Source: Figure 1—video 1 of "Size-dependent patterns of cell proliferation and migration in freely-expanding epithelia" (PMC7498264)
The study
The authors grow flat, single-layered sheets of MDCK-II dog kidney epithelial cells inside circular silicone stencils on collagen-coated plastic for about 18 h, remove the stencil so that the sheet has free space around it, and film it for about two days. They ask how the starting size of a tissue affects its later growth, cell movement and cell cycling.

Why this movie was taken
It is part of the basic description of the circular tissues after stencil removal. Two representative tissues are shown side by side: small on the left (initial diameter 1.7 mm) and large on the right (3.4 mm), seeded to the same cell density. The cells carry the FUCCI cell-cycle marker, but this movie is phase contrast only (4X objective, grey), so no fluorescence is shown. The area outside the tissues appears black. Imaging began 30 min after stencil removal, one image every 20 min; the printed clock runs from 0 to 2880 min. Scale bar 1 mm.

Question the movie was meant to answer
How do the area, outline and interior appearance of a tissue change over time once the stencil is removed, and does this depend on its starting size?

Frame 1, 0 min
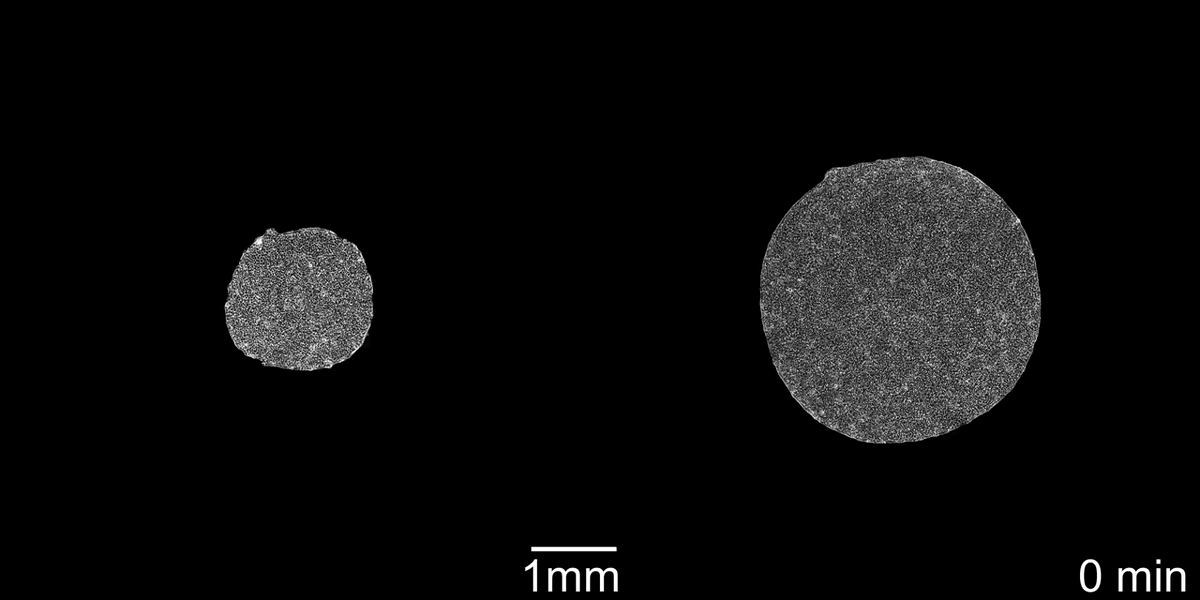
Two confluent MDCK sheets have just lost the barrier that confined them, and their margins have barely begun to respond. Each sheet is a kidney epithelial monolayer: E-cadherin junctions, coupled to actomyosin, bind neighbours together, while integrins grip the collagen below. In MDCK sheets generally, crowding restrains movement and cell-cycle entry. Once an edge is free, border cells extend lamellipodia and pull outward, and that traction passes through the junctions to followers, which can spread and resume cycling.

The experiment asks whether starting size changes this response. Both tissues were seeded at the same density, but the large one has about four times the area and only twice the perimeter, so a far smaller share of its cells lies near free space. If the edge drives expansion, the small tissue should enlarge faster relative to its starting area.

At 30 min after stencil removal, both sheets still keep the stencil's roughly circular shape, with no multicellular fingers. The fine, even phase-contrast grain from centre to rim fits a uniformly packed monolayer with no visible inner and outer zones yet. The small bumps on the margins are probably irregularities left by the stencil rather than leader-cell outgrowths. Cell-cycle state cannot be read without the FUCCI signal.

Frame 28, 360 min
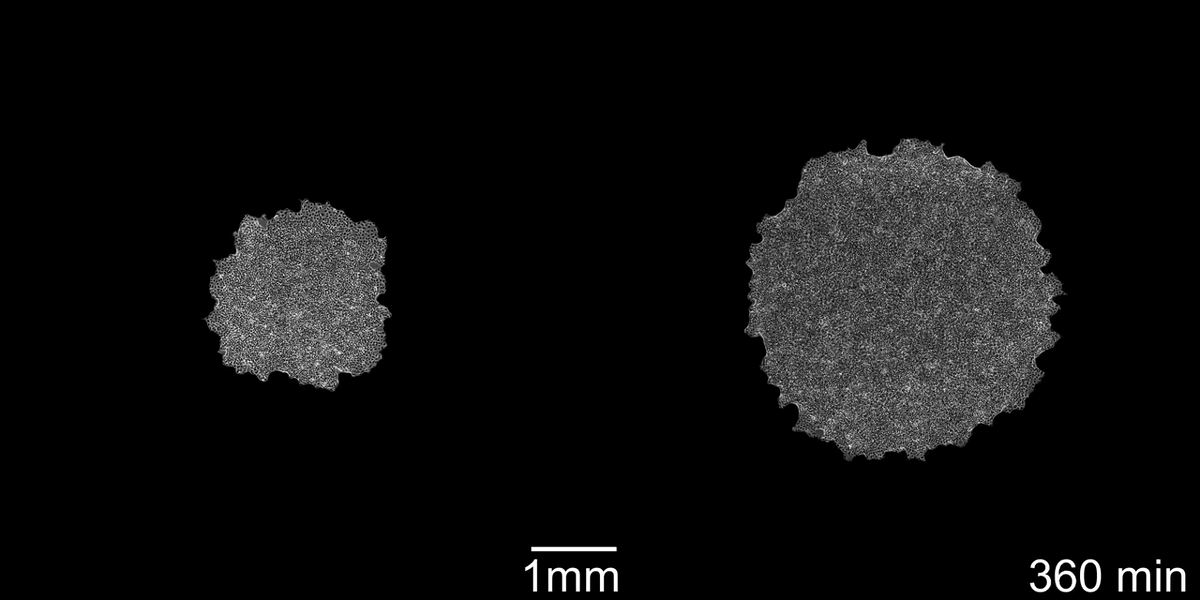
Both sheets have switched from sitting at the stencil boundary to migrating outward as connected tissues. Margin cells probably polarise toward free space, pull on the collagen with Rac- and Arp2/3-driven lamellipodia, and draw followers along through their junctions. Small scallops appear within the first hour, clearest on the small sheet, and by 360 min multicellular projections ring both tissues. The smooth concave arcs between them may be held back by actomyosin cables, which phase contrast cannot show.

The small sheet's radius grows by about 0.21 mm (34 µm/h) and the large one's by about 0.16 mm (26 µm/h), because the large edge starts slowly and then catches up. The small sheet gains about half its area and the large one a fifth.

The outward drift has spread inward from the margin. By 360 min it involves most of the small sheet, but only the outer 0.7 mm or so of the large one, whose central cells jostle at about 10 µm/h without net direction. Cells in the small sheet's projections already look larger than those inside. Six hours is well under one typical MDCK cycle, so much of the gain probably comes from spreading rather than division.

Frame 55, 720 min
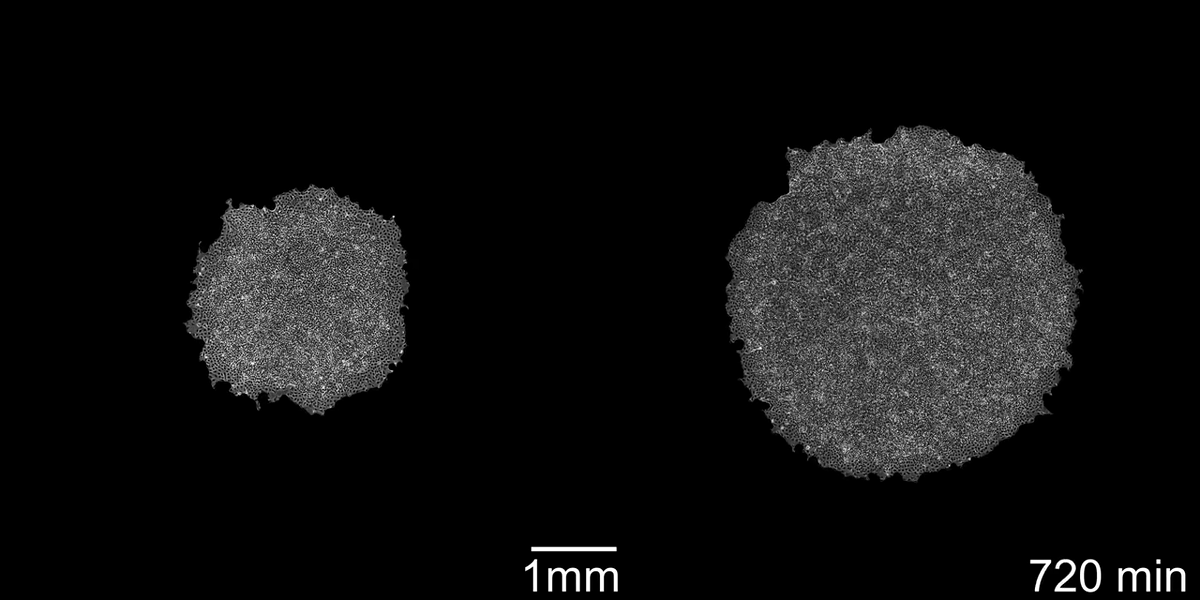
Outward migration now recruits the small sheet right to its core, while the centre of the large sheet is still left behind. Each radius grows by about 0.22 mm, or 36 µm/h, so edge speed no longer depends visibly on size. The small sheet gains nearly half its 360-min area and the large one a quarter.

By 720 min cells throughout most of the small sheet drift outward at roughly 15–25 µm/h. In the large sheet this drift reaches about 1 mm inward, and cells nearer the centre keep jostling at about 10 µm/h with little net displacement. Pull from the edge is probably relayed through junctions row by row, so a wide sheet takes longer to mobilise. Because velocity increases with distance from the centre, the small sheet's interior is itself being stretched.

The large sheet's bays begin to fill, leaving one deep notch; neighbouring projections probably widen and merge as followers crawl into the gaps. The small sheet's margin remains ragged, with several notches and tips. Cells along parts of the rim look larger and easier to distinguish than those inside. Some division may contribute, but phase contrast at this scale cannot measure it.

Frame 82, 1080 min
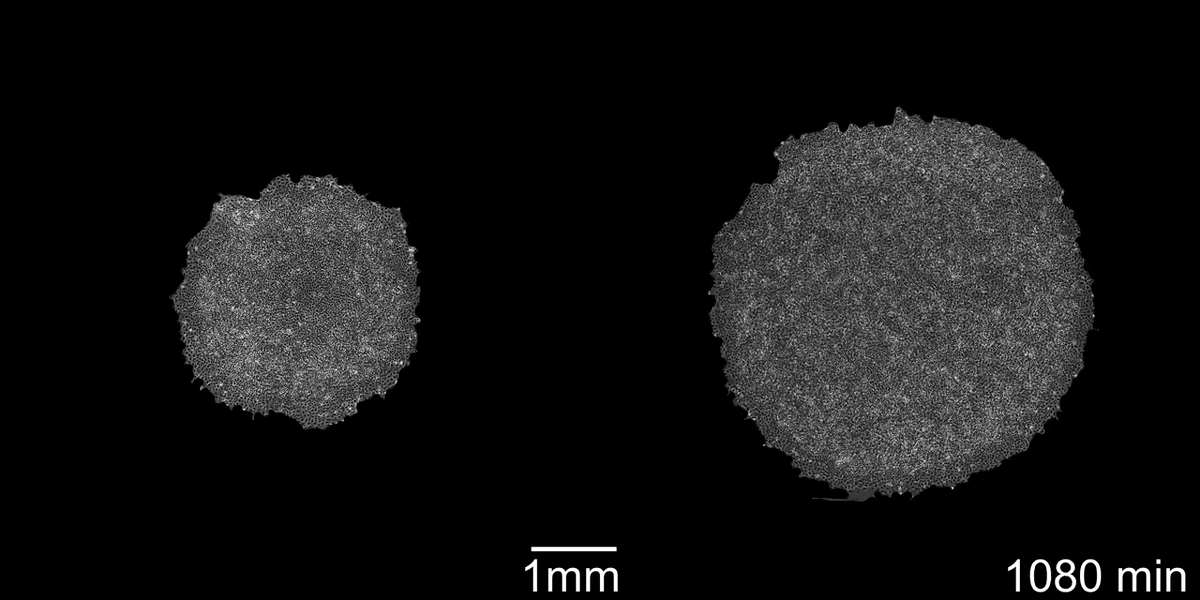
Both sheets keep advancing, and the small one slows more. Its radius gains about 0.15 mm (25 µm/h) and the large one's about 0.18 mm (30 µm/h), so the small sheet enlarges by about a quarter and the large one by nearly a fifth. At 18 h, roughly one MDCK division time (PMC7174381), division has probably begun to supply area alongside spreading.

The small sheet still flows outward almost to its centre, and a weak clockwise drift, up to about 10 µm/h, now adds to it around the core. In the large sheet the outward drift reaches 1.0–1.3 mm inward, while the centre keeps jostling at about 8 µm/h with little net outward motion.

The small sheet's lower slot closes by about 900 min and its remaining notches become shallower, whereas the large sheet's notch persists. The smooth tail under the large sheet appears late and lacks cell texture, so it is probably not a finger.

The small sheet now develops a darker, more evenly textured core inside a brighter ring. The core has roughly doubled in area since 360 min, at least as much as the whole sheet, so its cells have probably spread and thinned. The large sheet shows no comparable core.

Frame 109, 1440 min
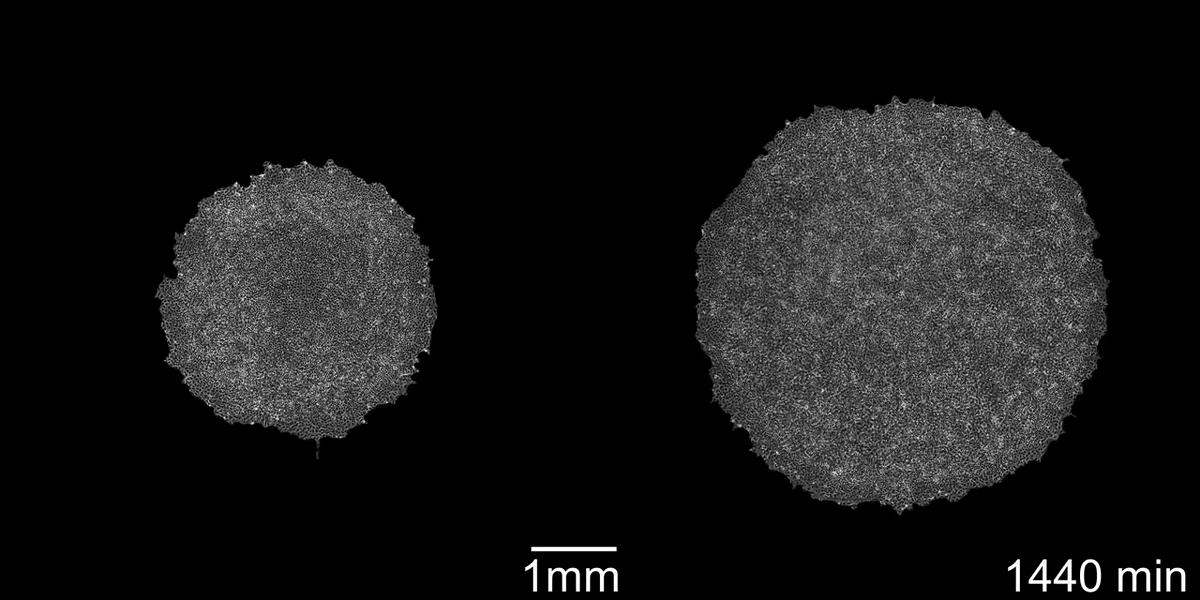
The two interiors now part ways: the small sheet's core starts to rotate together, while the large sheet's core comes nearly to rest. Edge speeds stay similar, with radius gains of about 0.15 and 0.17 mm in six hours (26 and 29 µm/h). The small sheet enlarges by about a fifth and the large one by about a sixth, reaching roughly 3.4 and 2.1 times their starting areas.

In the small sheet clockwise motion strengthens from about 10 to 17 µm/h within 0.8 mm of the centre, while the outer cells still move straight outward. Neighbours have probably aligned their crawling direction through junctions. In the large sheet inner cells slow from roughly 8–13 to 3–4 µm/h, mostly after about 20 h. Continued division without room to spread may be crowding them, but density is not measured here.

The small sheet's darker core broadens and stays clear. Its cells have been drawn outward and apart, so thinning fits better than crowding. Without division a 3.4-fold gain would make cells about 1.8 times wider, which is not evident, so cells have probably been added.

Followers fill the large sheet's notch by about 1320 min, leaving a flattened flank. The thin spike on the small sheet appears only at the end and cannot yet be called a finger.

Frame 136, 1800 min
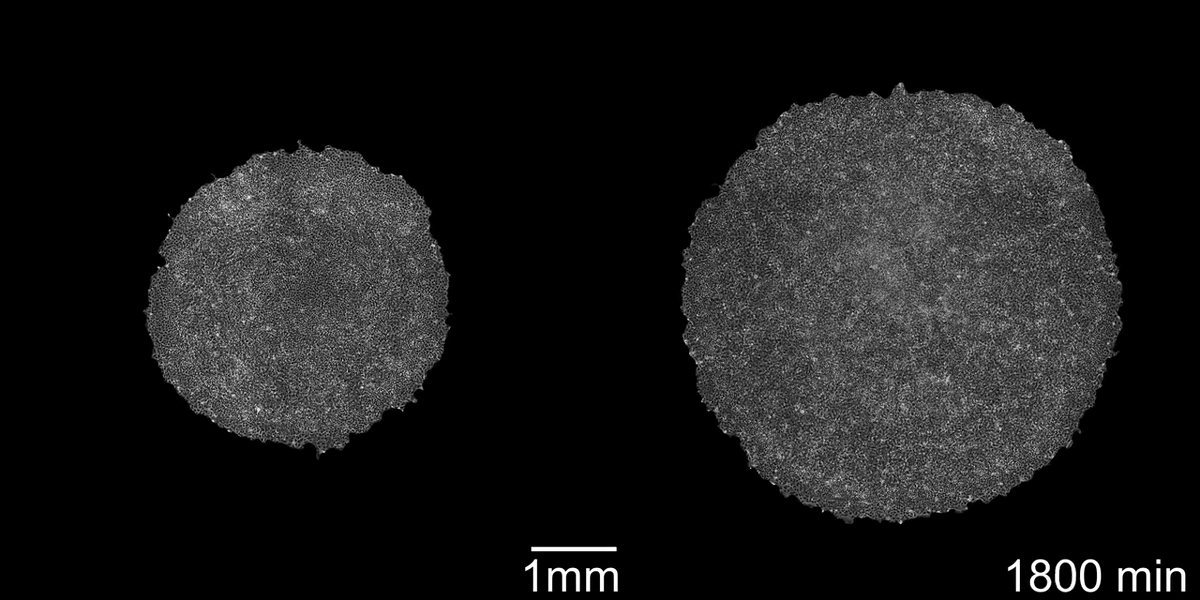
The small sheet's core is now a strong vortex, while the large sheet's core has nearly stopped moving. The rotation peaks at about 20 µm/h and extends roughly 1 mm from the centre. Outward flow in its inner half millimetre falls close to zero, so core cells circulate instead of feeding the front. In the large sheet inner cells slow further, to about 2–3 µm/h, and outward flow of 10 µm/h or more is confined to the outer 0.5–0.7 mm.

The edges hardly reflect this difference. Each radius gains about 0.15 mm in six hours, or 25–26 µm/h; the small sheet gains about a fifth in area and the large one about an eighth, reaching roughly 4.0 and 2.3 times their starting areas. Edge cells therefore seem to set their own pace, probably supported by spreading and division in the outer zone.

Short tips persist around increasingly rounded outlines. The small sheet's spike never advances; the margin grows over its stationary tip, so it was probably a fibre or debris rather than a leader-led finger.

The small sheet's dark core begins to lose contrast. The large sheet develops a brighter central patch after its cells have slowed, perhaps from changing cell height or packing, although uneven illumination could contribute.

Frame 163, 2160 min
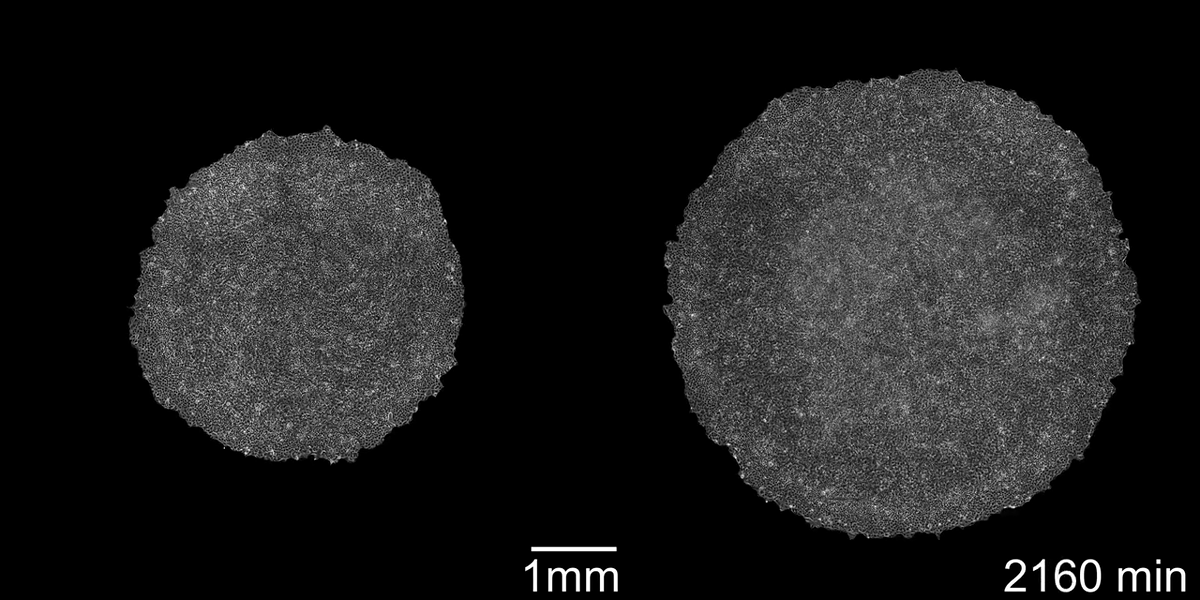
The small sheet's vortex persists through this interval and then starts to slow, while the large sheet's core is essentially motionless. The rotation falls from about 20 to 15 µm/h and still reaches about 1 mm from the centre; beyond it, cells move outward with no consistent rotation. Inner cells of the large sheet move only 1–2 µm/h, and their phase-contrast pattern stays recognisable for hours, unlike that of the small sheet. Crowding probably blocks neighbour exchange there, as in older MDCK colonies whose motion and division become suppressed together (PMC7174381).

Both edges still advance by about 0.18 mm, or 30 µm/h, so the front does not need a moving interior. The small sheet adds about a fifth to its area and the large one about a seventh, reaching roughly 4.9 and 2.7 times their starting areas.

The large sheet's bright centre widens to about 1.6 mm in radius and gains contrast. It lies within the quiet region, favouring a real change in cell height or packing, although uneven illumination remains possible. The small sheet's dark core fades into a nearly even texture as rotation continues.

A notch opens in the small sheet's lower margin beside the overgrown spike, persists for several hours and largely closes, so a local obstacle may have held cells back.

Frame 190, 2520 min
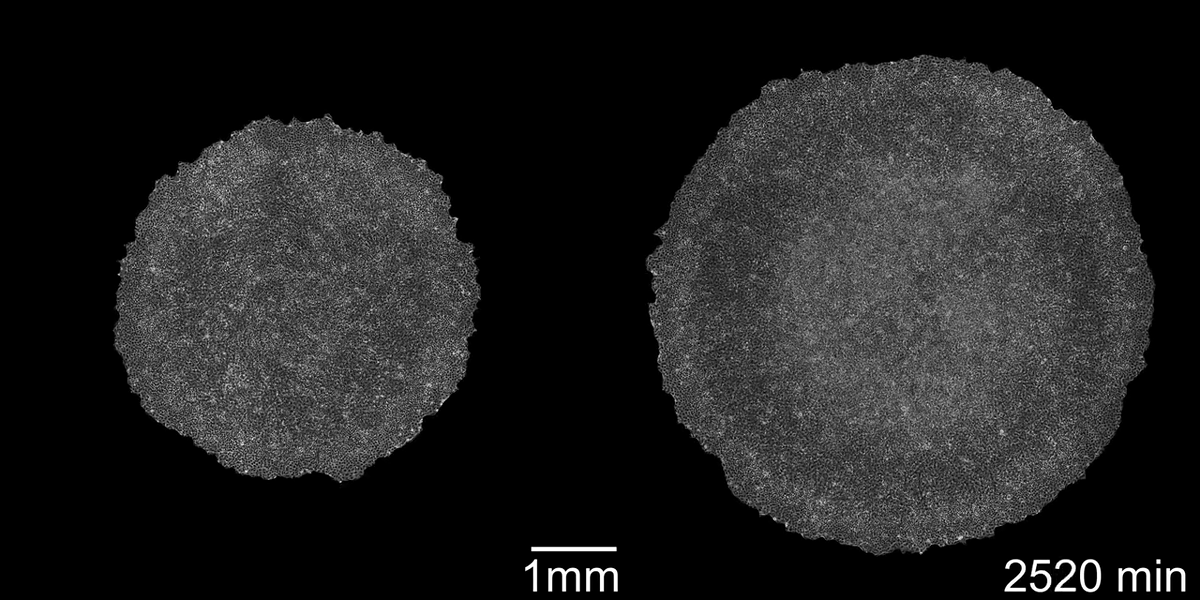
Both sheets keep extending at the edge while their interiors quieten, the small one gradually and the large one already at rest. The small sheet's vortex slows from about 15 to 10 µm/h. Its faint curved streaks fit cells sheared or aligned around the rotating core. Inner cells of the large sheet move about 1 µm/h, and only the outer 0.6 mm or so still flows outward at 10 µm/h or more.

Each radius gains 0.17–0.18 mm, or 29–30 µm/h. The small sheet adds nearly a fifth to its area and the large one about a seventh, reaching roughly 5.8 and 3.0 times their starting areas. Division must be supplying many cells in the small sheet, although phase contrast cannot count them.

The large sheet's zones are clearer: a bright centre, a darker annulus and a brighter, mottled rim. The centre, about 1.6 mm in radius, nearly matches the original stencil footprint, but the match is probably coincidental. Following the tissue flow, it holds mainly cells that began within about 1.25 mm of the centre, drifted outward by some 0.3 mm in the first day, and then stopped. The small sheet shows no such zoning.

The small sheet's lower notch reopens and persists, while the large sheet's lower flank develops a lagging step.

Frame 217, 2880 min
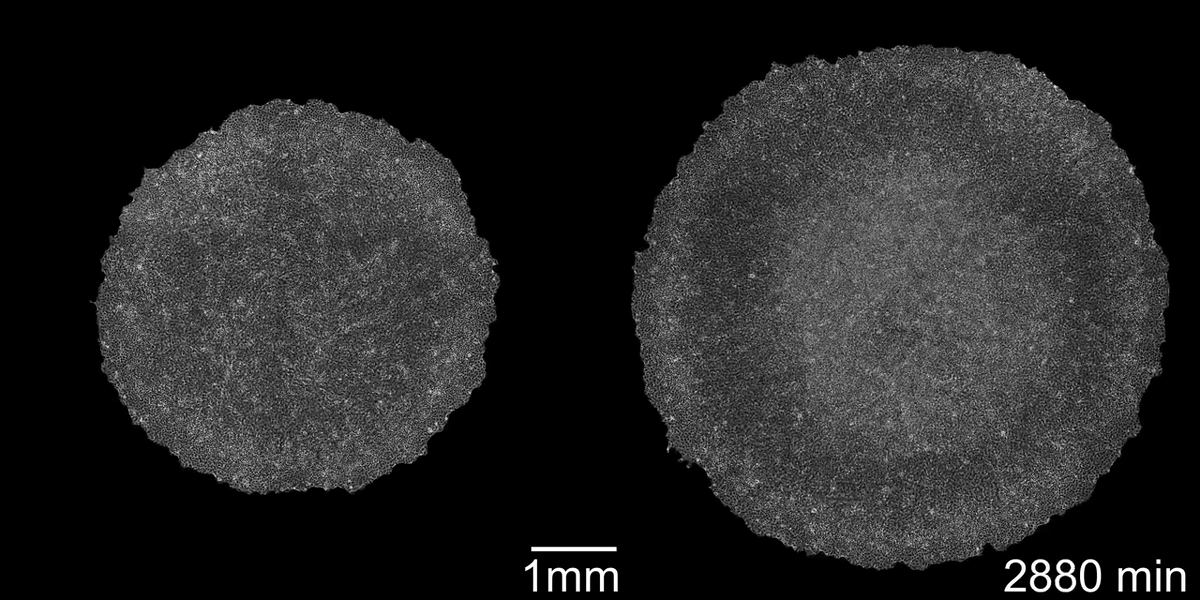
Both sheets are still expanding as cohesive monolayers at 48 h, with edge cells pulling outward and proliferation probably supplying much of the new area. The small sheet's radius gains about 0.20 mm and the large one's 0.18 mm. Over the whole movie each radius has grown by about 1.4 mm, about 30 µm/h, so edge speed is nearly size-independent. Relative growth is not: the small sheet ends about 7 times its starting area and the large one about 3.4 times.

The small sheet's vortex is winding down to about 5–6 µm/h and never reverses. Its inner cells now move at about 8 µm/h or less, still far faster than the 1 µm/h of the large core. The small interior therefore seems to be quietening like the large one, but about a day later.

A sevenfold gain by spreading alone would make cells about 2.6 times wider, which is not evident in the finely grained interior. Two to three rounds of division could account for this.

The large sheet's bright centre keeps its size while the outer zones widen, as expected from stationary inner cells behind a moving rim. The small sheet still lacks such zoning; one short interior streak persists, perhaps aligned or compressed cells. Followers largely fill its lower notch, leaving a flattened margin.

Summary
An MDCK sheet expands by coupling edge migration to interior flow and cell division. Border cells crawl into free space, junctions probably pass their pull to followers, and proliferation refills the stretched layer. Traction, junctions and cell cycle are not visible here.

At 0 min both sheets are evenly packed discs. By 360 min, multicellular projections ring both margins and outward motion is spreading inward from the edge. By 720 min it involves the whole small sheet but only the outer 1 mm or so of the large one. By 1440 min the outlines are rounder, and the small sheet has gained about 3.4-fold in area.

The interiors then diverge. The small core turns clockwise as one vortex, about 1 mm in radius, which strengthens from about 1080 min, peaks near 20 µm/h around 1800 min and fades to 5–6 µm/h by the end. The large core slows from about 10 to 3–4 µm/h between roughly 1200 and 1500 min and is nearly still (about 1 µm/h) from 2160 min. Both fronts still average about 30 µm/h to 2880 min: fastest in the first 12 h, slower around 1080–1800 min, then faster again.

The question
Largely answered for area. Comparing 0 with 2880 min, each radius grows about 1.4 mm, but the small sheet ends about 7 times its starting area and the large one about 3.4 times. Relative growth depends on starting size, while edge speed barely does; the greater perimeter per area of the small sheet explains this. Both outlines roughen by 360–720 min, then become rounder with short tips by 1440–2880 min, with no clear lasting size effect. Interiors differ in appearance: a transient dark core in the small sheet (1080–1800 min), a persistent bright centre in the large (from about 1800 min). They also differ in motion: vortex versus arrest. One tissue per size shows no variability, and density was not measured.

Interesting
1. Similar edges enclose opposite interiors. A stopped core does not slow the large front, so edge speed is probably set locally; in a model of contact inhibition, the boundary likewise moves at a speed set by cell motility and not proliferation (PMC7174381). High confidence in the motion, moderate on cause. Severing the rim from the core, or blocking division, would test it.

2. The large sheet's bright centre nearly matches the stencil footprint, but probably by coincidence: its cells drifted outward for a day, stopped, and then the zone brightened. Crowded, taller cells are likely. In the study's separate FUCCI recording of the same two tissues, the G1 signal comes to dominate this centre, while the small sheet's core and both rims keep stronger G2 signal, so arrest of motion and of cycling may go together. Moderate confidence. Height maps and density counts would test it.

3. Confined MDCK discs rotate as one body only up to about 200 µm across (work cited in PMC9943890), yet this vortex is about 2 mm wide in an unconfined sheet. The still-moving outer ring may act as a soft boundary, and the core, stretched and probably thinned earlier, may be fluid enough to align. Low confidence on cause. Repeats with intermediate starting sizes, and checks for rotation in either direction, would test it.

